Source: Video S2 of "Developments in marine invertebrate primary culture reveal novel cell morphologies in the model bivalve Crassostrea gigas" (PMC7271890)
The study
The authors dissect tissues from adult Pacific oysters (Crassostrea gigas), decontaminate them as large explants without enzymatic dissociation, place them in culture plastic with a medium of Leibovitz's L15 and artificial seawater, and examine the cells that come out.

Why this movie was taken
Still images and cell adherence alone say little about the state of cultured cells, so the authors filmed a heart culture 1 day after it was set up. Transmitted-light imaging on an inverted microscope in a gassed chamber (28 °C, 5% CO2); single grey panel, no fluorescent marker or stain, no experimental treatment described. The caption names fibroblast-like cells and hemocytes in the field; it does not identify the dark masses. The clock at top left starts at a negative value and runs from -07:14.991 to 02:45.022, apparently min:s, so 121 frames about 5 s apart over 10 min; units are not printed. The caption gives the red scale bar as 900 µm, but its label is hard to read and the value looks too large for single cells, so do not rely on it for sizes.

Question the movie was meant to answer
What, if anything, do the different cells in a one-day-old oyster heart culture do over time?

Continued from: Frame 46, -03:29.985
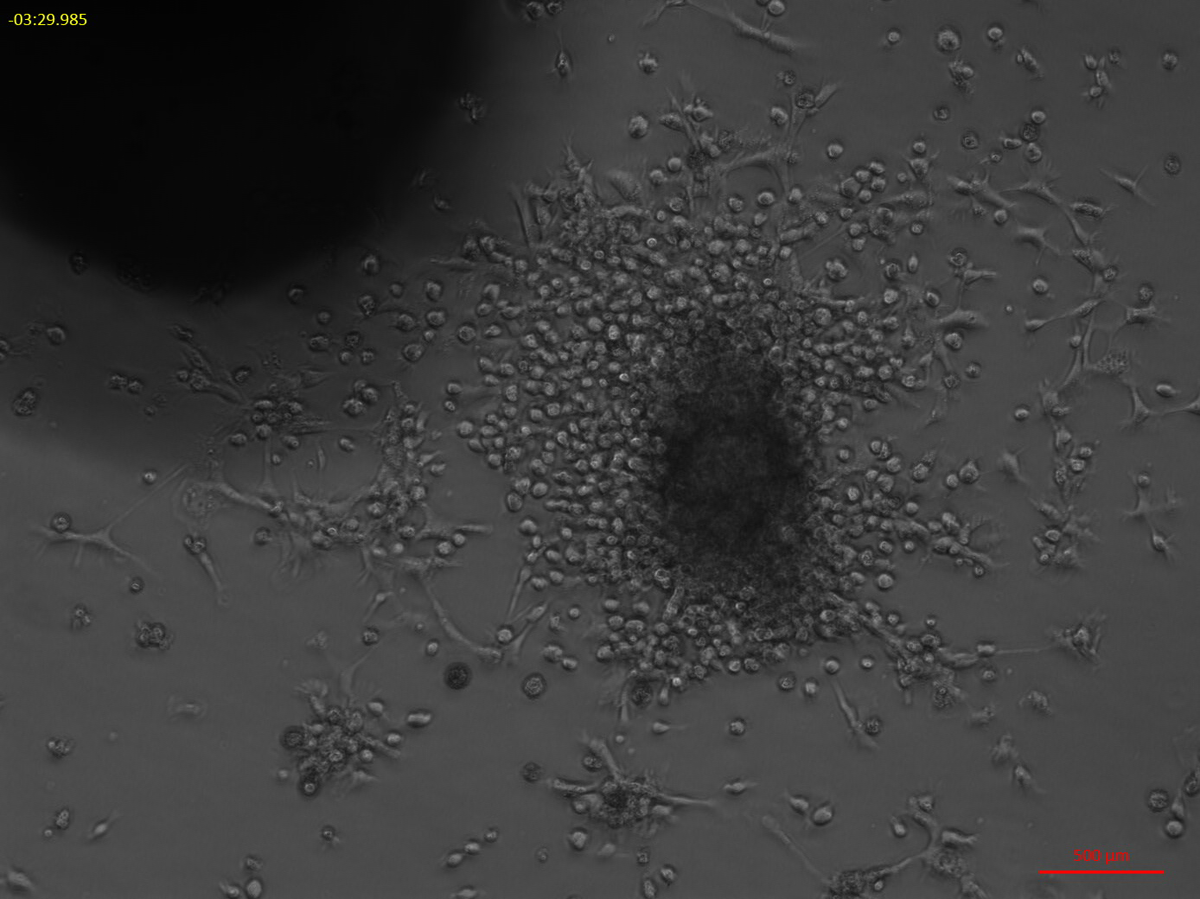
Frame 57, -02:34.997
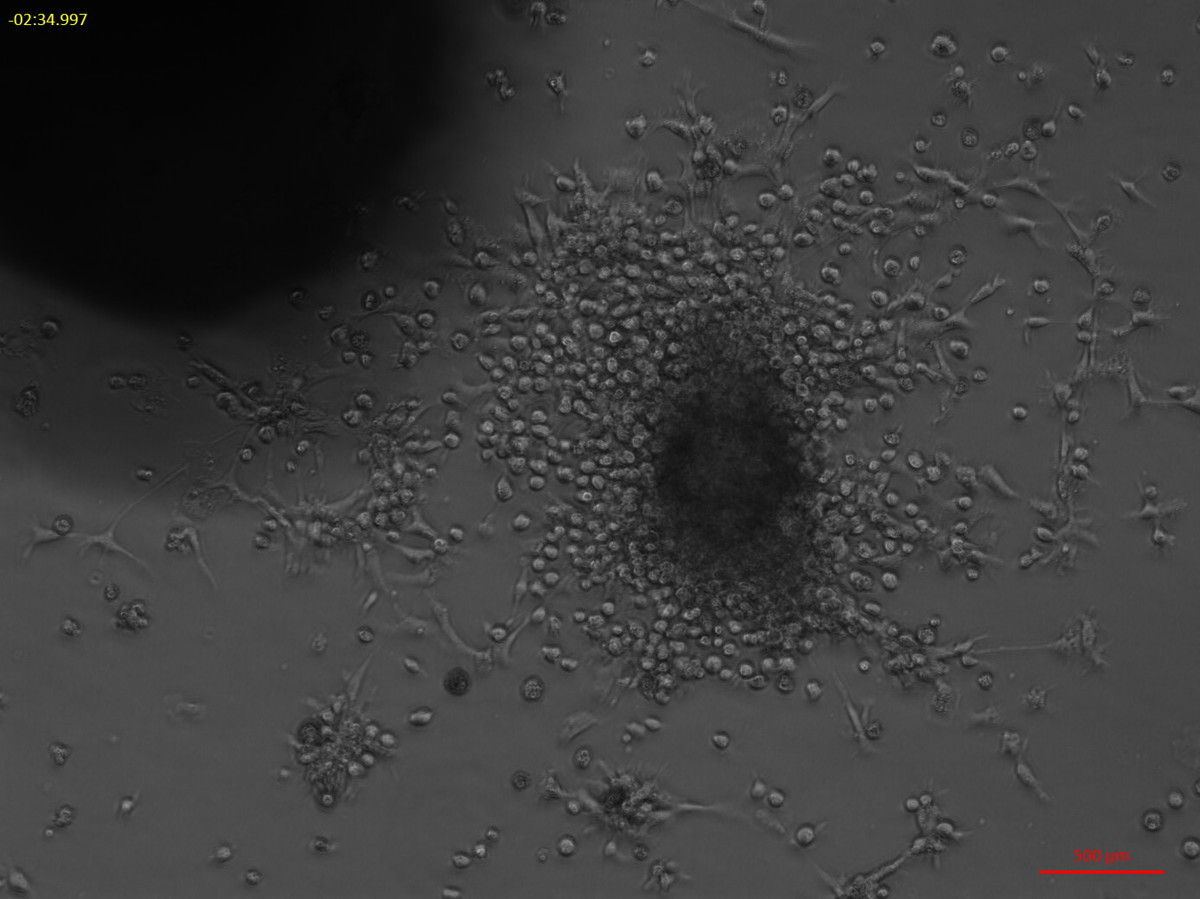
The explant again rests for about 45 s by the clock, then swings within the last 10 s: its lower edge covers the cells it had just exposed and its crowd-facing side withdraws. The last five large swings have each begun about 55 s after the one before. Such even spacing fits slow, self-triggered contraction of heart muscle, and whole flat-oyster hearts kept in culture for two weeks can beat only about twice a minute before their medium is changed (PMC13578407). But a regular disturbance from the chamber, or a faster beat sampled out of step by frames 5 s apart, would look alike.

The satellite cluster below the crowd sheds cells. The flattened process it had raised toward the crowd loses its stalk within about 20 s, becomes a separate spread cell and moves off toward the crowd's edge. A second piece breaks from the arm opposite the spindle cell, keeping at most a thin thread. The cluster is left more compact, with its arm toward the spindle cell intact. What looked like a reaching process was therefore at least partly a cell migrating out, probably by its own actin-driven protrusion and rear detachment. Beside the crowd, away from the explant, spindle-shaped cells extend outward. The core shows no clear growth.

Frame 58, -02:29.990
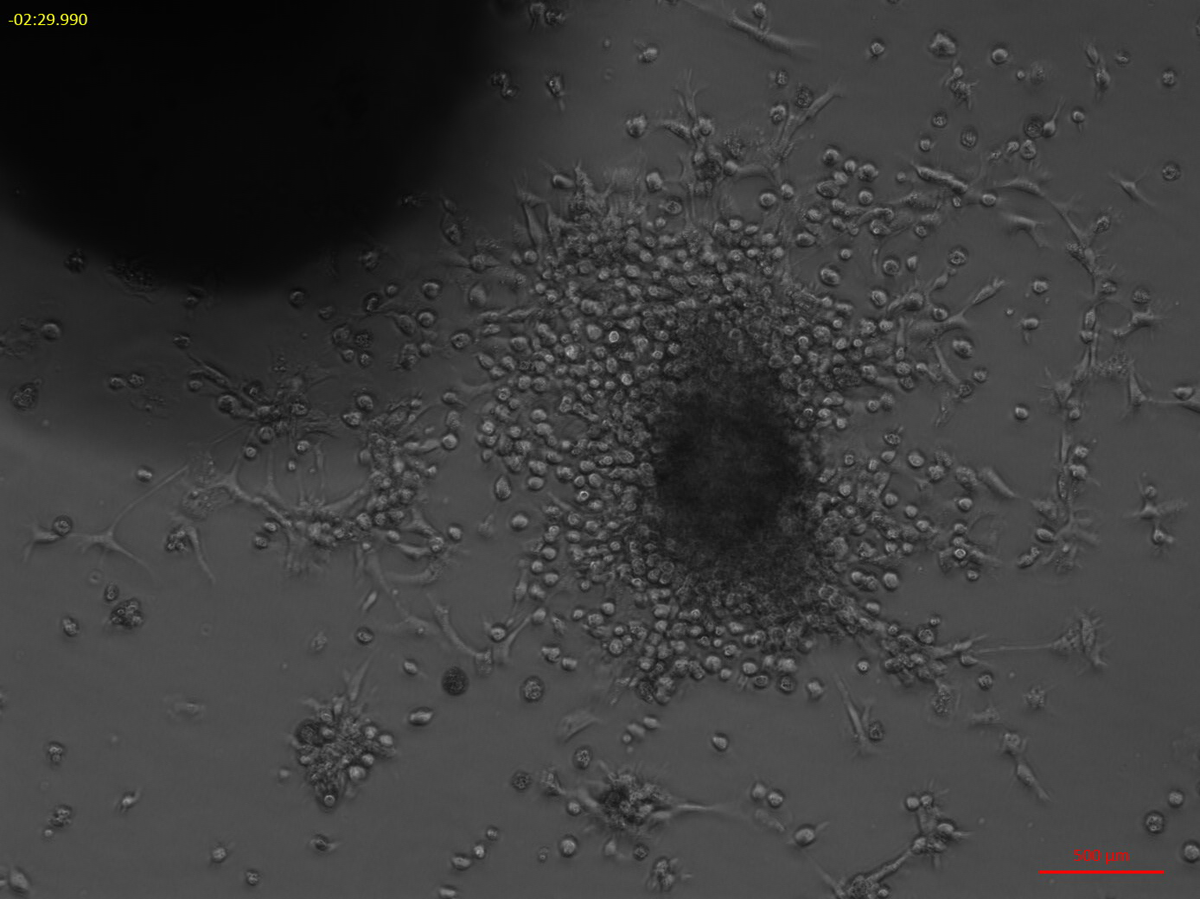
The explant swings back within one frame step (about 5 s by the clock), so the latest excursion, like the previous one, lasts only briefly before it is reversed. Its lower edge withdraws to its former line and again exposes the rounded cell and granular patch it had covered, while its crowd-facing side advances, ending slightly nearer the crowd than after the last return. This repeated recovery suggests an elastic tether or the tissue's own recoil, on top of a slow drift. It also fits a slow series of myocyte contractions, each followed by relaxation, but the motion still does not show what starts each swing.

The three-armed cell and the network below the explant hold their places. Separate clumps and rounded cells nearby shift slightly, but no more than they do while the explant rests. No pulse of flow is therefore visible at the plastic, which modestly weakens passive rocking by the medium, though flow higher up, where the explant lies, could be missed.

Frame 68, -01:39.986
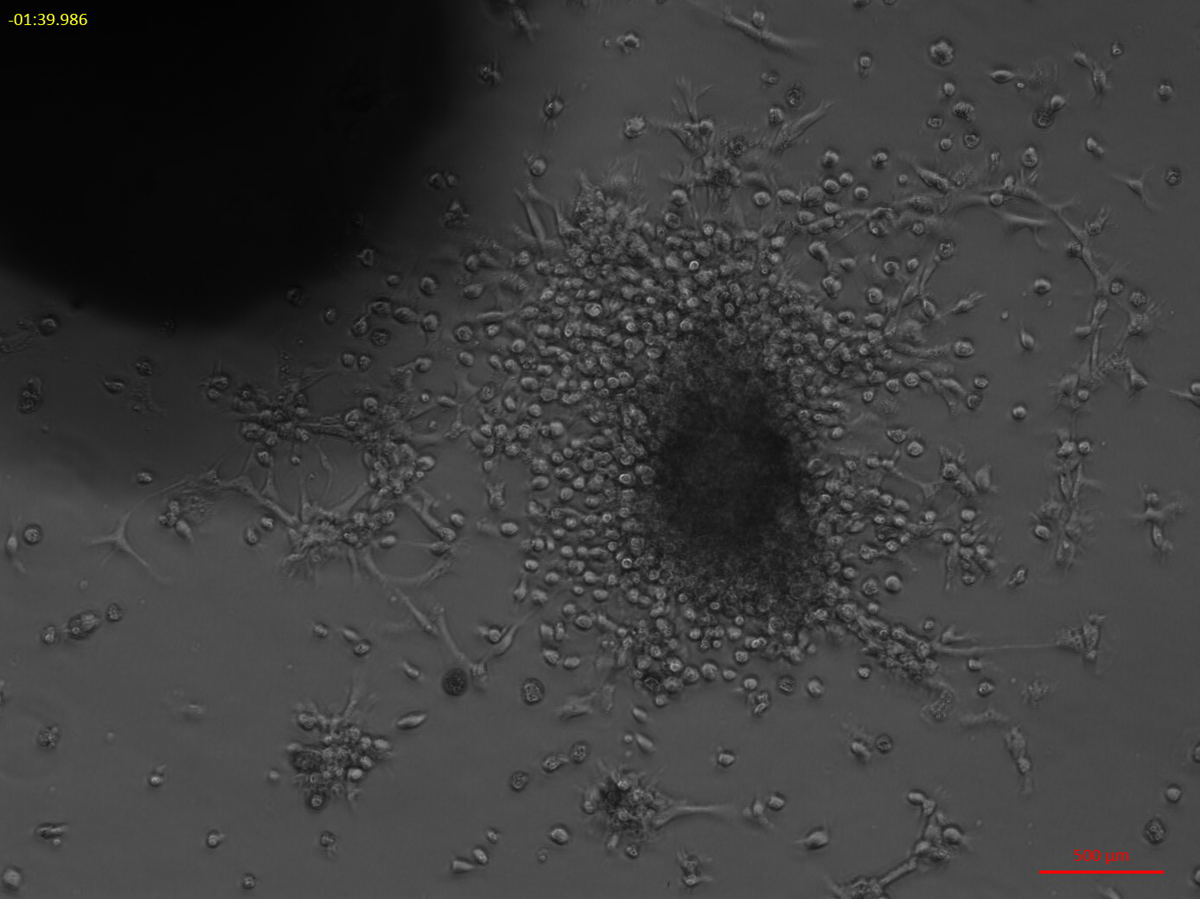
The explant swings again on the schedule of its earlier cycles: it rests near its returned posture for about 45 s by the clock, then within the last 10 s its lower edge covers cells beneath it and its crowd-facing side withdraws. This swing starts about 55 s after the last, extending the evenly spaced run to six excursions. Such regularity keeps slow pacing by heart muscle plausible, though a periodic disturbance in the chamber, or a faster beat undersampled at one frame per 5 s, could still produce it.

Attached cells change during the rest, so their remodelling does not depend on the swings. The three-armed cell loses its contact with a rounded cell, which moves off, but keeps its long strand, now bowed and joined by a small granular group at the network's margin. The network cluster below the explant draws in its comb of projections and spreads a thin fan instead. The satellite cluster below the crowd loses its last thread to the cells on the side opposite its spindle partner, probably by adhesion release. Conversely, a compact clump near the three-armed cell loosens into a row of cells, so aggregation is reversible here. The core shows no clear growth.

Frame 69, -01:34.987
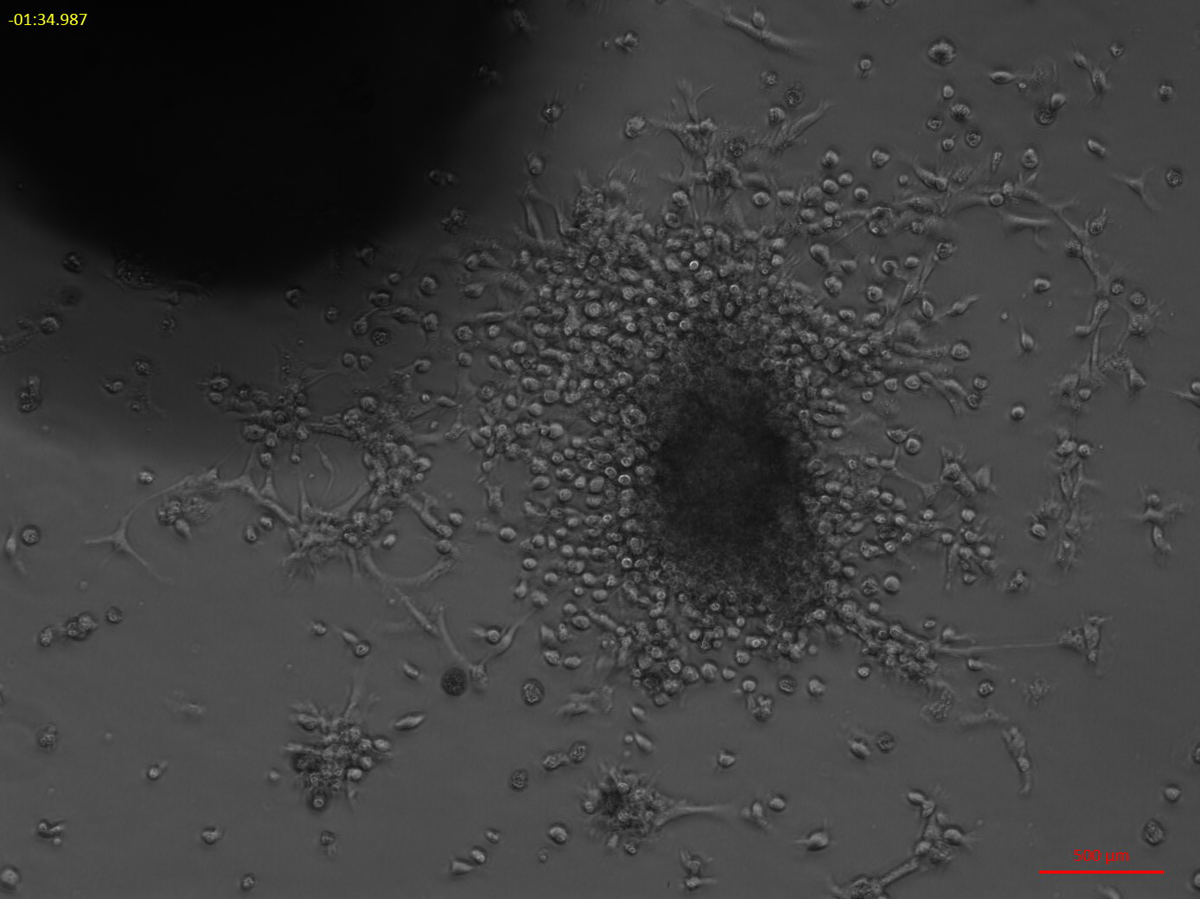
The explant returns within one frame step (about 5 s by the clock), making this the third brief excursion in a row. Its lower edge withdraws to expose rounded cells and the granular patch, its crowd-facing side advances, and its paler blurred fringe retreats with the lower edge, so the piece again tilts or shifts as a whole. These three returns come about 60 and then 55 s apart, so the whole out-and-back cycle repeats, not just its onset. A brief myocyte contraction followed by elastic recoil would explain this, but a periodic push on a tethered piece still could too.

One rounded body near the uncovered patch is out of focus while the cells around it are sharp, so it probably floats above the plastic or clings to the explant. The attached network and three-armed cell hold their places. The crowd, its core and the satellite cluster show no clear remodelling, as expected over so short a step.

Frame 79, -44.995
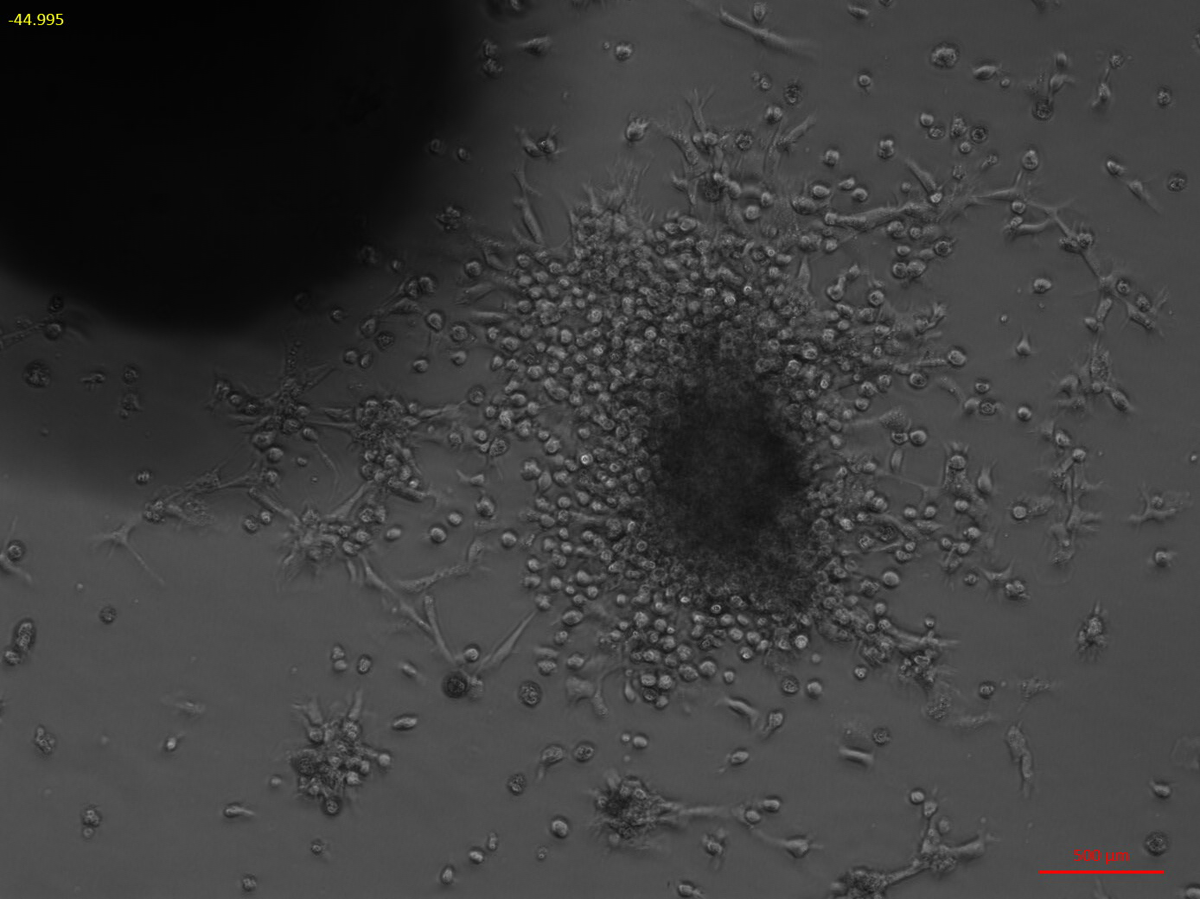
The explant completes another rest and swings again. For about 45 s by the clock it makes no large move, then in the last frame step its lower edge covers the granular patch and its crowd-facing side withdraws to expose cells. The onset comes about 60 s after the last, the seventh large excursion in a run spaced 55 to 60 s. A loose clump below the explant travels steadily away from the network, about three cell diameters in this interval, by similar amounts in each frame step and no faster during the swing. It therefore crawls or drifts on its own, and gives no sign that the swing stirs the medium near the plastic.

Adherent cells remodel independently of this. The thinned arm from the crowd's lower side loses its thread early in the rest, leaving its tip as a separate, anchored group while the base draws into the crowd; tension probably broke a weak link. The satellite cluster does the opposite, its arm now meeting neighbouring cells in a short chain. Part of the network below the explant tightens into a dense knot, consistent with actomyosin pulling. The core shows no clear growth.

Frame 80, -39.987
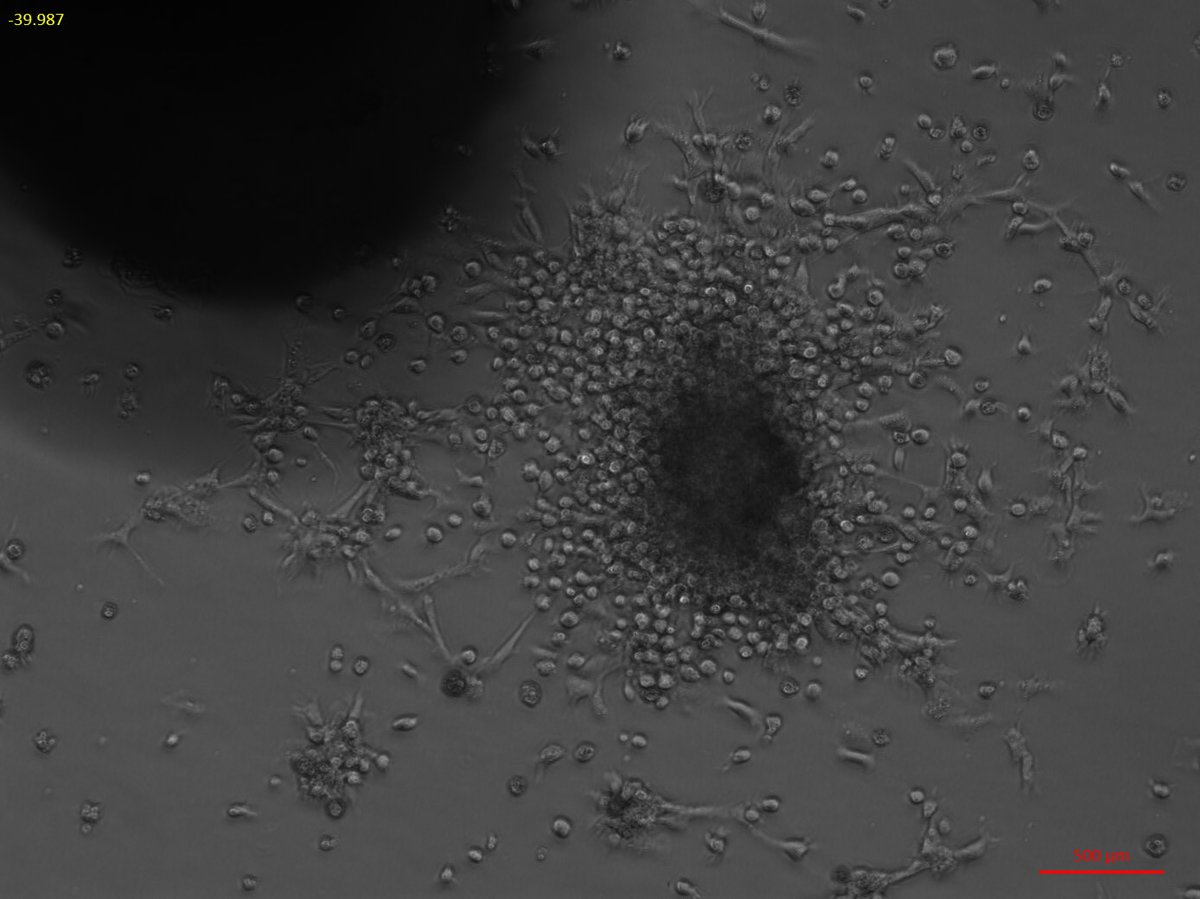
The explant springs back to its resting posture within one frame step (about 5 s by the clock), the fourth brief excursion in a row to end this way. Its lower edge and paler fringe withdraw together, exposing the granular patch and several rounded cells, while its crowd-facing side advances over cells beside it. The last three returns are about 60, 55 and 55 s apart, and the piece spends only a small part of each cycle displaced, as brief myocyte shortening and elastic recoil would produce. After each of these returns its crowd-facing side has ended a little nearer the crowd, so a slow drift of the resting position accompanies the swings.

A periodic push on a tethered piece would give the same return, and with one frame every 5 s a much faster regular beat could be sampled slightly out of step and look like a cycle of about 55 s.

The attached network beneath holds its shape, and loose cells below it shift no more than during rests. The crowd, core and satellite cluster show no clear remodelling.

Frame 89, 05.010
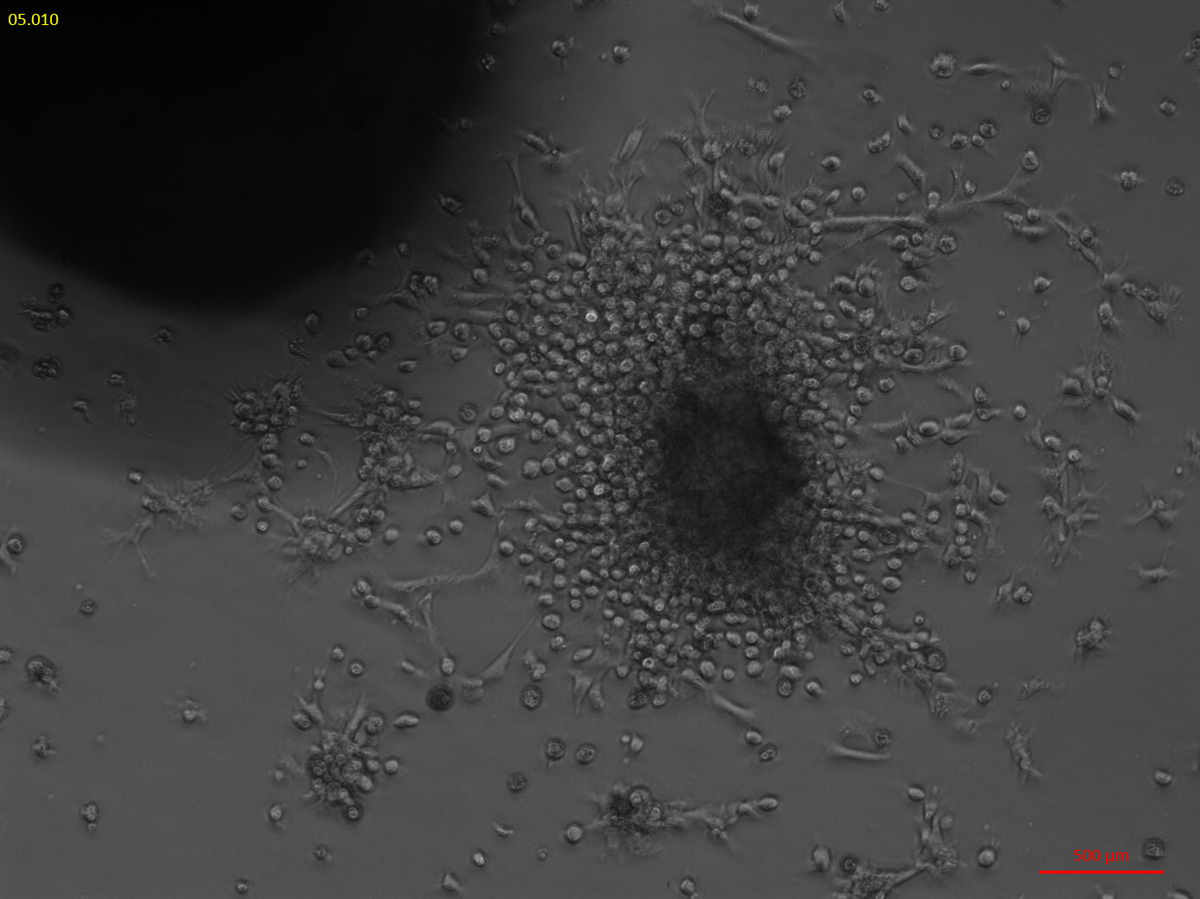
The explant begins another excursion, but gently. It stays near its resting posture for about 40 s by the clock, then over the last two frame steps its lower edge edges down toward the granular patch and its crowd-facing side starts to withdraw, reaching only about half its usual displacement by the end. The onset comes about 50 s after the last, but a gradual start cannot be timed better than a frame or two, so it does not show a faster pace. Myocyte pacing, an undersampled faster beat and a periodic push all remain possible.

The attached network contracts during the rest, so its own cells probably drive this. Near the explant, an outstretched group gathers into a rounded cluster, and the network's lower cluster separates from the branched strand leading away from the crowd. That strand stays spread, as expected if one junction gave way under actomyosin tension while other adhesions held. A dark rounded cell also parts from a granular neighbour near the strand's far junction. The satellite cluster keeps its arm and its outer chain, and gains another cell that crawls up from below and joins at the junction, so here recruitment outweighs loss. The core shows no clear growth.

